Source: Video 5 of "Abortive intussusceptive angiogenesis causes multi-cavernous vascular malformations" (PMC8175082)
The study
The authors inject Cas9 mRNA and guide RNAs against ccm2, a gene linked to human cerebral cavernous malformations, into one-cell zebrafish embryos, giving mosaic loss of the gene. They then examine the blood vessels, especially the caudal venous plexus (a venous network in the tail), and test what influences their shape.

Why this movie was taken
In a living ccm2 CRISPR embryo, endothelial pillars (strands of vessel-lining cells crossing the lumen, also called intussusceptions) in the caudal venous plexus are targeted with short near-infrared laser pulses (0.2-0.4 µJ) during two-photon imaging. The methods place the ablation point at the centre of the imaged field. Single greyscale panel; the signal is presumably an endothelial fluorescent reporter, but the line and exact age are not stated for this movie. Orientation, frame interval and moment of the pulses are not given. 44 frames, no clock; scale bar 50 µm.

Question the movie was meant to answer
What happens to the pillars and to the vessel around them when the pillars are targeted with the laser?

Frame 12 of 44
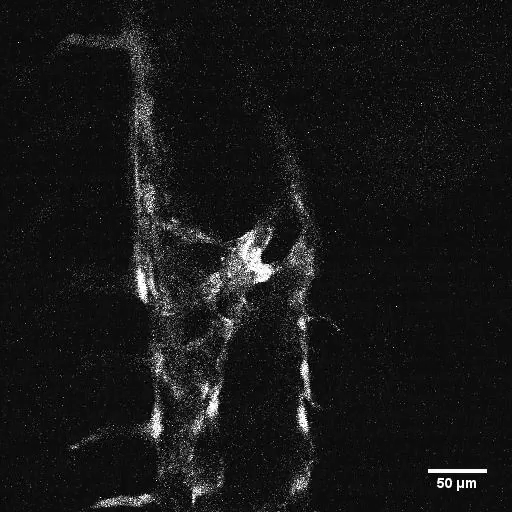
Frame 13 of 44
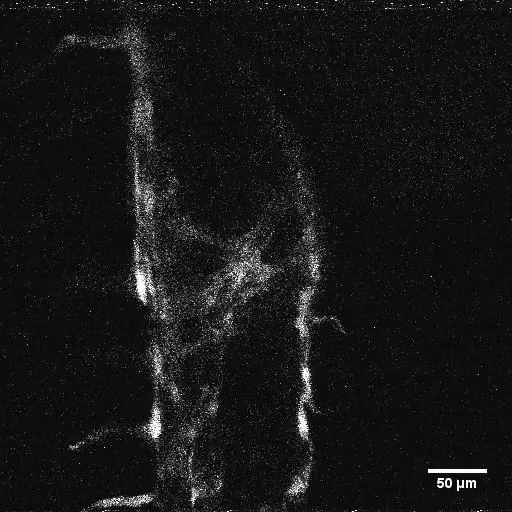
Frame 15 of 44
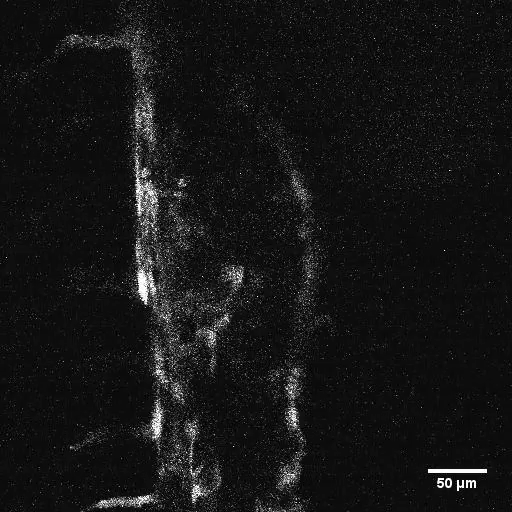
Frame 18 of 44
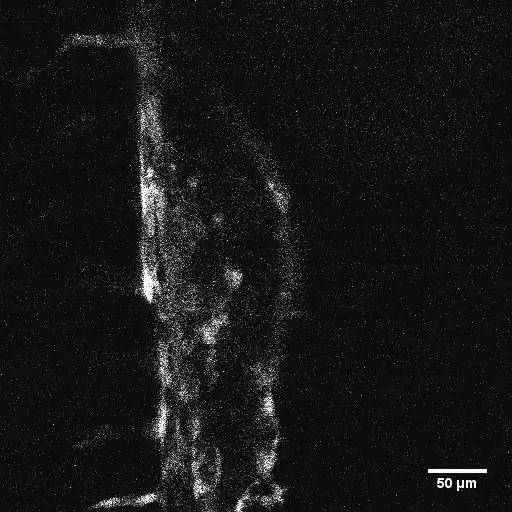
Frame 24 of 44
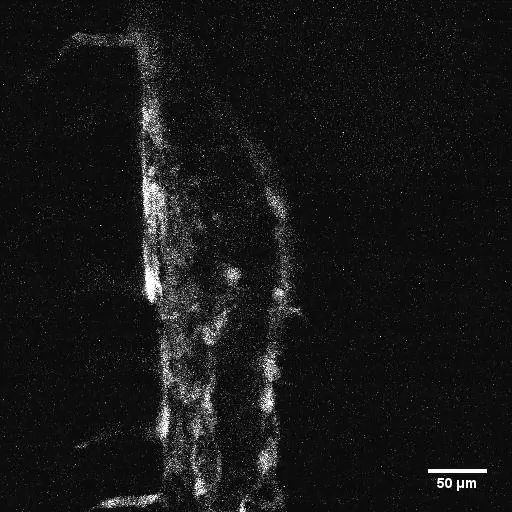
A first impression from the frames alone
The wall springs outward locally first, then narrows along the vein after a delay. Seen: at frames 13-14 the outer wall moves outward only around the lost attachment. From frame 15 it reverses, and the vein narrows well beyond the target, fast at first and then more slowly. Inference: these look like two mechanical processes. Cutting a strand under tension should let the wall move out, so the later inward movement needs another cause, such as lower distending pressure from easier drainage, a leak, slowed flow or active contraction. If easier drainage is the cause, pillars would both restrain a ccm2-mosaic vein locally and keep it dilated overall.

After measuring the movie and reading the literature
Cutting a pillar frees the vein wall locally
In one zebrafish embryo, when a laser cut a cell strand crossing a swollen tail vein, the wall beside the strand moved outward by about 5-7 micrometres, and within about a frame the whole imaged stretch of vein began to narrow by roughly a fifth to a third; why it narrowed is untested.

This is one ablation in one embryo and one plane. The tests that would settle the cause (pulses beside the pillar, a z-stack, a stopped heart, labelled blood) are absent from the movie and were not found in the paper.

A vein swollen with blood should bulge further if a strand holding its wall is cut, and shrink if the cut lets pressure fall. The movie shows motions of both kinds, but not the clean sequence the first reader described.

The pulses mark their own moment. Only frame 13 has rows of saturated dots, about 125 pixels apart along each line, as expected from the 5 kHz laser. Frame 14 is the first clean view afterwards.

In frame 14 the outer wall has moved outward by 5-7 µm at 4 of 4 tracked levels beside the lost pillar, and slightly inward at 5 of 5 levels further down. None of 26 quiet windows shows a comparable step. A second edge measure agrees at the target but extends the outward stretch lower. The opposite wall hardly moves.

Several measurements limit this. The same stretch had drifted inward before the cut; against frames 1-3 the gain is only 0.5-4.6 pixels, so most of the step is recovery. The wall is equally sharp before and after at row 195, but loses sharpness at row 330 in frame 14, and the filopodium dimmed before the cut. A local change of section is therefore not excluded.

The vein then narrows by 22-31% at 3 of 3 measured widths, fast until about frame 18. A body shift of up to 8 pixels accompanies it but is too small to explain it. The claimed delay is weak: every level moves inward by frame 15. The target lags by up to about one frame from its pre-cut position, and less when measured from frame 14. My own idea, that a fixed outward offset simply adds to a uniform collapse, holds between the two regions but fails within each.

Release of tension remains the best reading of the outward step (about 0.55). A pressure fall best explains the narrowing, but easier drainage, a leak, slowed flow and active contraction cannot be separated. Earlier and larger narrowing toward the probable heartward end does not favour the simplest drainage picture.

The source paper reports the narrowing and attributes it to relieved obstruction. Recoil of cut endothelial structures and rapid constriction of this plexus are known. What is left as new is the local outward step, seen once.

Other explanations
1. Local change of optical section for the outward step (about 0.2). For: single plane; row 330 loses sharpness at f14; pillar signal vanishes. Against: row 195 equally sharp, filopodium visible, inner wall matched.

2. Gas bubble or laser injury pushing the wall (about 0.2). For: pulses are focused at field centre near the pillar; no off-target control. Against: no rimmed round void seen; inner wall not pushed locally. Not excluded.

3. Leak, or slowed or stopped flow, as the cause of narrowing (about 0.25). For: vein-wide onset. Against: no direct evidence; blood unlabelled.

4. Active endothelial contraction after injury (about 0.25). For: this plexus shrinks rapidly after an LPA6 agonist, filmed every 20 s (PMC8564058). Against: all levels start within about a frame and most change is done in about 4 frames; frame interval unknown, so not decisive.

5. Body movement as sole cause (about 0.1). Tissue shifts up to 8 px, the wall 30-52 px relative to it.

Rivals 1-2 concern the outward step, 3-5 the narrowing, and they can act together; probabilities need not add to 1.

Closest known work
Nearest: PMC8175082 (source, opened): same movie, narrowing reported. Left as new: the local outward step at the cut, the inward drift before it, and timing at several levels.

PMC12848307 (passages opened): laser cuts of endothelial actin in zebrafish intersegmental vessels recoil, so tension-bearing endothelial structures are known; it cuts cortical bundles, not a pillar across a lumen.

PMC8564058 (passages opened): rapid constriction of the caudal vein plexus by an LPA6 agonist; no pillar cut.

PMC10706262 (passages opened): pillars in this plexus form, retract and merge; a branch closes when its flow stops, 'as if the pressure that held it expanded disappeared'; no laser cut in passages read.

PMC6026200, PMC11849999: search results only, not opened.

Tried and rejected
Peak-column tracking failed where the pillar outshone the wall. Ridge tracking is unreliable at row 490, at rows 110-160 after frame 15, and at row 310. The faint upper intersegmental vessel gave noisy matches (0.44-0.66). A clean sequential delay was rejected. A lasting offset simply added to a uniform collapse, put forward in my first draft, holds only between groups and fails within them, so it is dropped as a claim. Speed in µm/s is not claimed: frame interval is unknown; if Figure 3E-F come from this file, about 2-5 s per frame is implied (inference).

